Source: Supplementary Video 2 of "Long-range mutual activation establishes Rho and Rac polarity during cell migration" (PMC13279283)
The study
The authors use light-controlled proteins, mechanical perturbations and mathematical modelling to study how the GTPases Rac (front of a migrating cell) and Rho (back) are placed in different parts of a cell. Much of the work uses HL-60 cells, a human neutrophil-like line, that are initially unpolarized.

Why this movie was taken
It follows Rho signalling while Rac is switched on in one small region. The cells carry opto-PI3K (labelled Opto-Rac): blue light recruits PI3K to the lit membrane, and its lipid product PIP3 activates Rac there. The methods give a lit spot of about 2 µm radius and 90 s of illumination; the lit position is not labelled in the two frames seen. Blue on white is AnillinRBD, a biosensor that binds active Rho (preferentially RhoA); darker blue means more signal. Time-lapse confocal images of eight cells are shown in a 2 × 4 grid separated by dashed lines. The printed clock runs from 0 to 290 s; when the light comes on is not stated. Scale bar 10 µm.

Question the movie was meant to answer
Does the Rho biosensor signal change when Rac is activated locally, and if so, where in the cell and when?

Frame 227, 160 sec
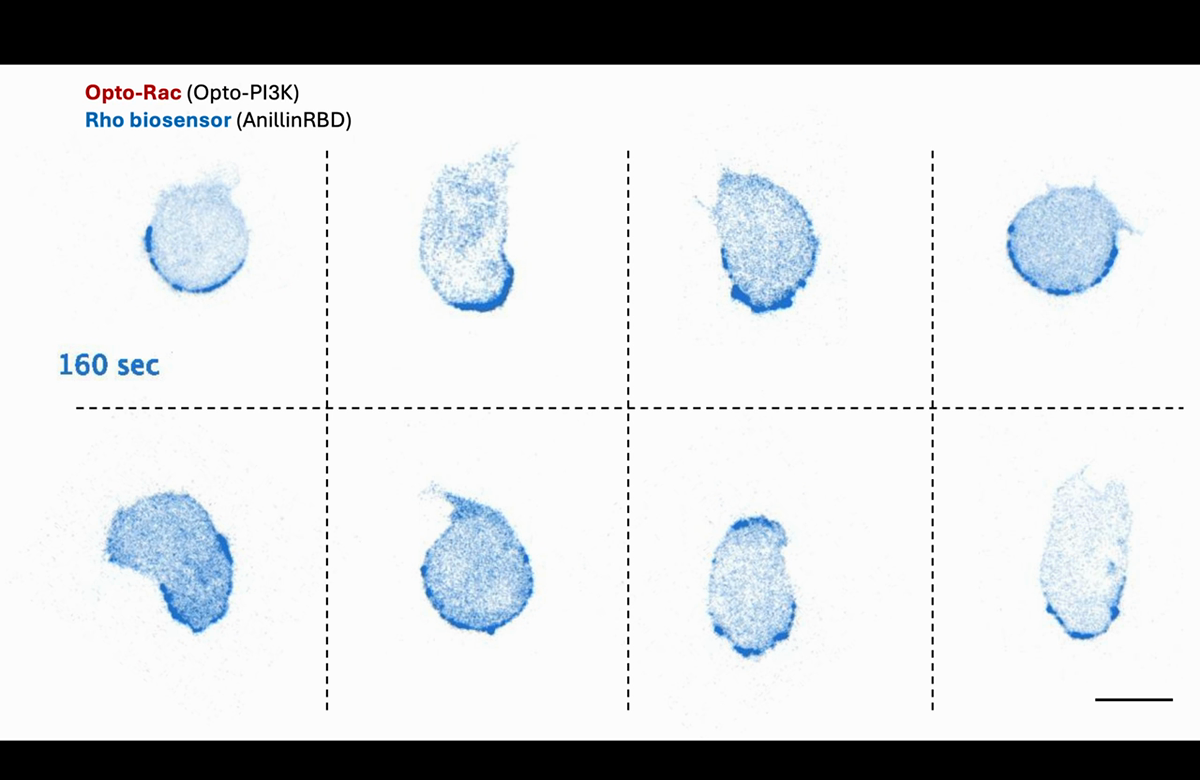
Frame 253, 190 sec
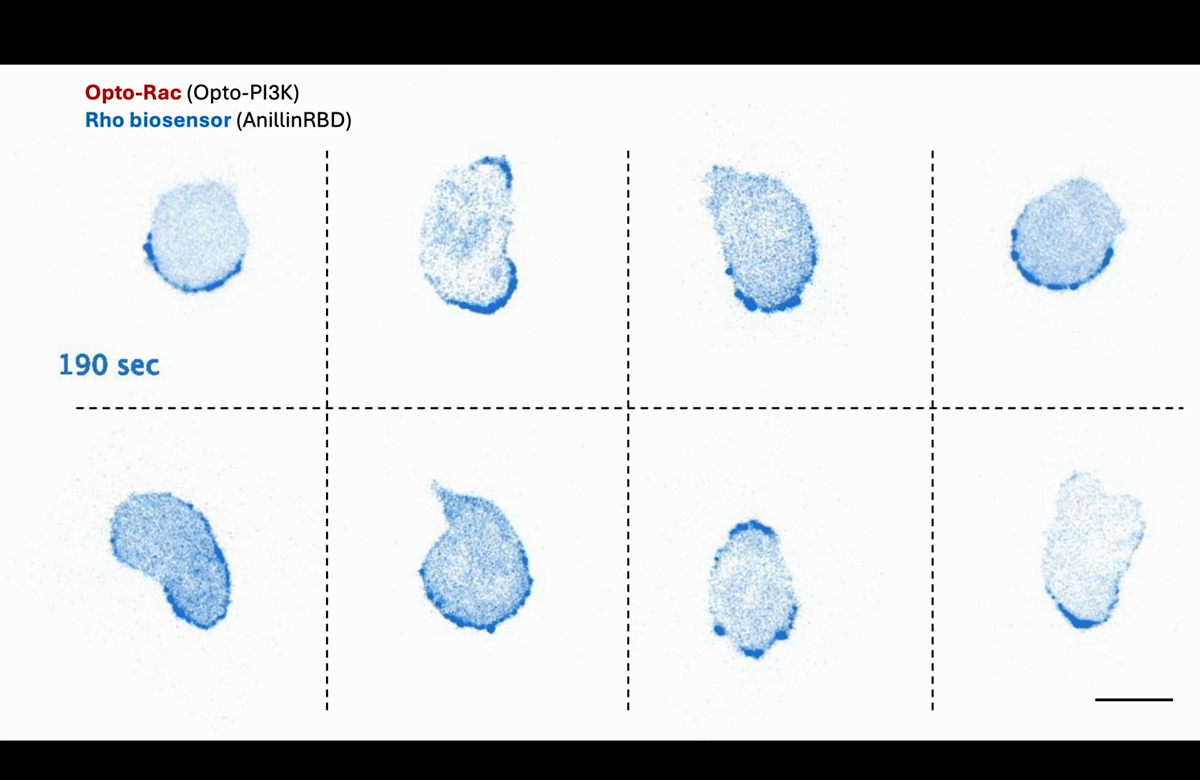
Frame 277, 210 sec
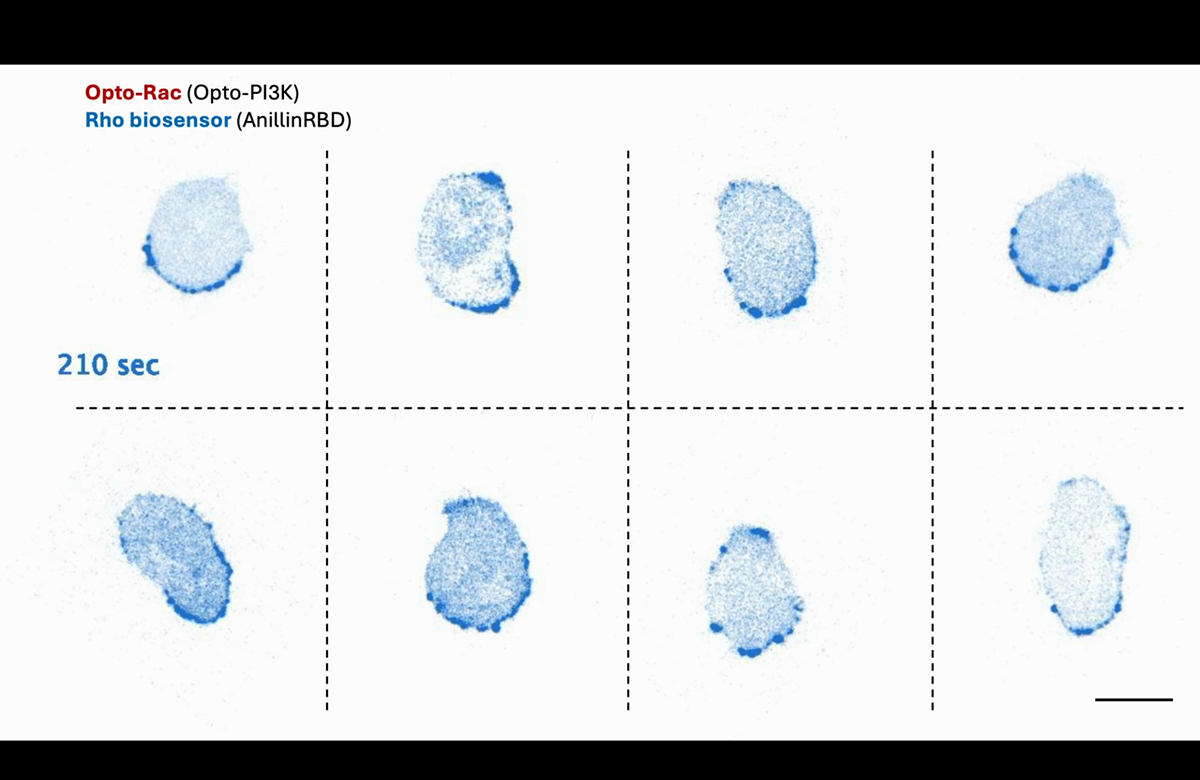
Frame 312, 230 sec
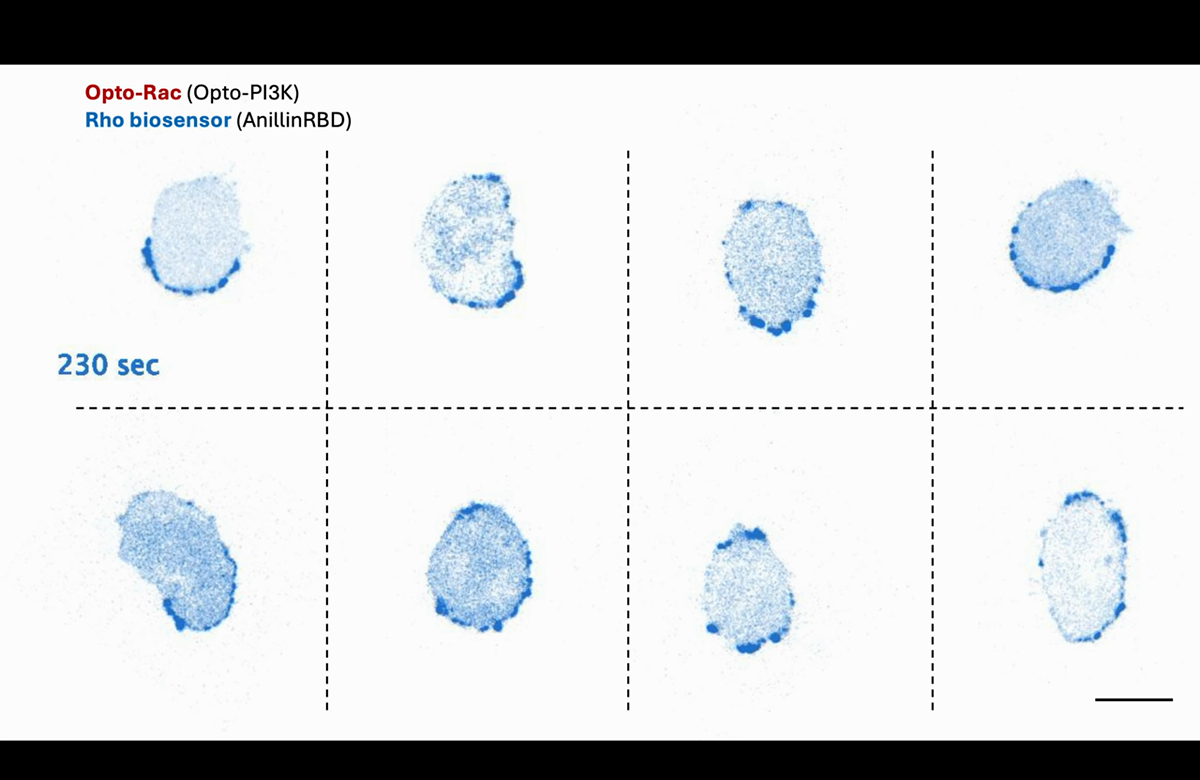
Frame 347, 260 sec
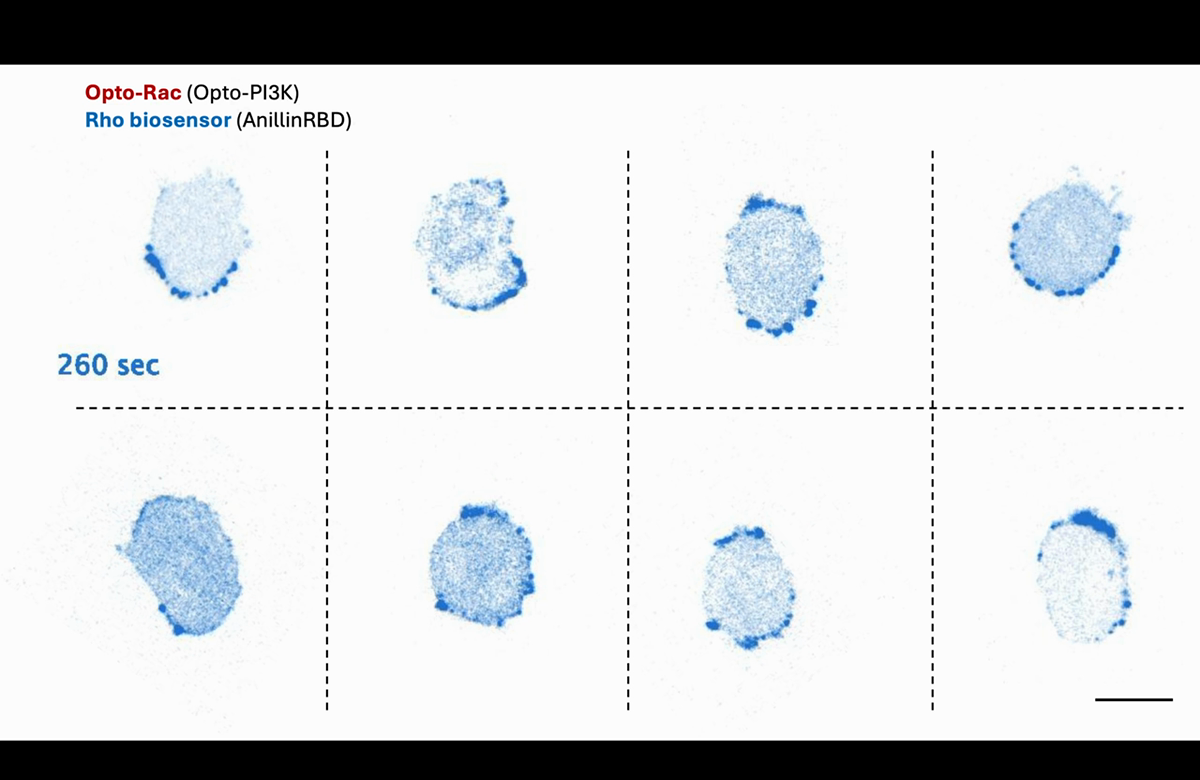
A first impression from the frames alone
Active Rho overshoots at the former Rac front, inverting the Rho pattern in some cells. Seen: after the target mark goes at about 150 s, AnillinRBD builds dense caps on edges that had been protruding and Rho-poor. The third lower cell does this by 160 s, the second upper by 190 s, the second lower from about 220-230 s, the last lower from about 230 s and the third upper from about 250-260 s. In the last lower cell the cap becomes the strongest cortical signal while the tail nearly empties. Simple relaxation would return scattered puncta. Inference: the spent front may become unusually permissive for Rho, through refractory Rac, leftover GEFs or slack membrane. The wide spread in delay also suggests a threshold switch rather than passive decay. Folded membrane at a collapsed front could exaggerate the caps.

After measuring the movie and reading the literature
Rho gathers where a light-made front collapses
After blue light stops driving a cell's front, five of eight cells in one movie pile a sensor for the contractile signal Rho onto the collapsing front, and in three of the eight the old front ends brighter than the old rear, though without a membrane dye in these cells crumpled membrane may account for part of it.

What is missing comes first. None of the eight wild-type cells has a membrane dye or Rac sensor, so whether Rho overshoots per unit membrane, and why, cannot be settled here. The single dye test available came out against overshoot.

What is seen is firm. Light makes a cell build a Rac-driven front, and Rho rises at the far side. After the light, five of eight cells gather dense Rho sensor on the old front (images). In all five the cap is larger than any patch of equal width on the same cell before light, for example 560 against 170 or 1113 against 191 pixels, so ordinary wandering patches are unlikely. In three of eight the old front ends brighter than the old rear. Three cells form no cap, one of them poorly measurable.

The wide spread of delays was read as a threshold switch. In four of five capped cells the cap starts within about 10 s of the front tip pulling back, so delay mostly reflects when each cell retracted. The fifth lags by about 50 s, and two caps keep growing after retraction ends, which simple coupling does not explain.

Crumpled membrane is a real contributor. In Supplementary Video 5, one Rictor knockout cell with CellMask, the collapsed front is dense in both channels. Rho per membrane is 0.17-0.25 while protruding and 0.43-0.46 after collapse, but was 0.35-0.47 before light: recovery beyond packing, not overshoot. It is one mutant cell with clipped display values.

The likeliest account is ordinary: Rac falls, Rho returns as the spent front retracts, and surplus membrane thickens the signal. Rac at protrusion followed by Rho at retraction is published in A431 cells, though far slower (PMC10724141), and the authors say much the same of blebs in peer review. I do not claim that contraction causes the cap: with blebbistatin the mean front Rho still recovers to slightly above baseline, whereas with Y-27632 it stays low (Extended Data Fig. 2).

The paper plots mean front Rho to 290 s in 43 cells and it stays below baseline (Fig. 1g); its kymographs and model show no front rebound. So the caps cannot be assumed typical, and scattered timing would hide them in a mean. What is left as new is the front-to-back inversion in three of eight cells. Wild-type recordings with CellMask, which Methods say accompanied most experiments, aligned to retraction instead of light, would decide it.

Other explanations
1. Membrane folding alone (about 15%). For: CellMask-dense blob at the collapsed front, thick caps, one Video 1 cell keeps a small Pak-PBD cap after collapse. Against: in the KO cell Rho/membrane roughly doubles from protrusion to collapse; the fourth upper cell retracts without a cap.
2. A spent front specially over-permissive for Rho: refractory Rac, leftover GEFs, low tension (about 20%). For: in 5 of 5 capped cells the cap exceeds any pre-light patch on that cell; 3 of 8 invert; two caps outgrow the retraction; blebbistatin front recovers without myosin activity; the fourth upper cell, retracting while still lit (tip 148->175 at 120-140 s), makes no cap. Against: no excess per membrane in the KO cell; 3 of 8 lack caps; mean control front stays below baseline to 290 s (n=43); Y-27632 front stays low.
3. Chance return of ordinary Rho patches (about 5%). For: last lower cell's pre-light patch. Against: caps are larger than any pre-light patch in all five and sit at the lit pole.
4. Threshold switch to explain delays: not needed in 4 of 5, where delay tracks retraction; not excluded in the third upper.
5. Focus, drift or splice: unlikely; tail falls while front rises in one plane, at different times in different cells.

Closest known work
Nearest opened: PMC10724141 (Nanda 2023). Same: Rac enriched at protrusion, Rho enriched at retraction and depleted at protrusion, linked by Rac-recruited Arhgef11/12. Differs: adherent A431 cells, spontaneous cycles, Rho maximum more than 470 s after Rac. Left as new here: in suspended-type neutrophil-like cells, release of an imposed front is followed within about 10-110 s by a polar cap, and in 3 of 8 cells by front-back inversion of the Rho pattern.
PMC10553818 (Town & Weiner 2023; opened, but only reference-list passages came back; abstract): local negative feedback on Rac at opto-PI3K fronts in HL-60; I read nothing there on Rho.
Abstracts only: PMC4766498 and PMC8942371 (GTPase timing at edges; high RhoA-GTP precedes retraction); PMC8595366 (optogenetic reversal in HL-60, rear refractory through myosin II); PMC4029798 (reversible PA-Rac1 lamellipodia).
Source peer review (opened): Rho late in blebs.

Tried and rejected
A check sectors rejected: crop cut the upper row. A check band means dilute thin caps and miss thick ones; dense-pixel counts used instead. A check ratios rejected: wrong frame indexing and registration; redone in a check. Threshold switch: not needed in 4 of 5. Folding as sole cause: disfavoured by one KO cell only. Random patches: tested and disfavoured. Contraction as the cause of the cap: withdrawn after Extended Data Fig. 2H.

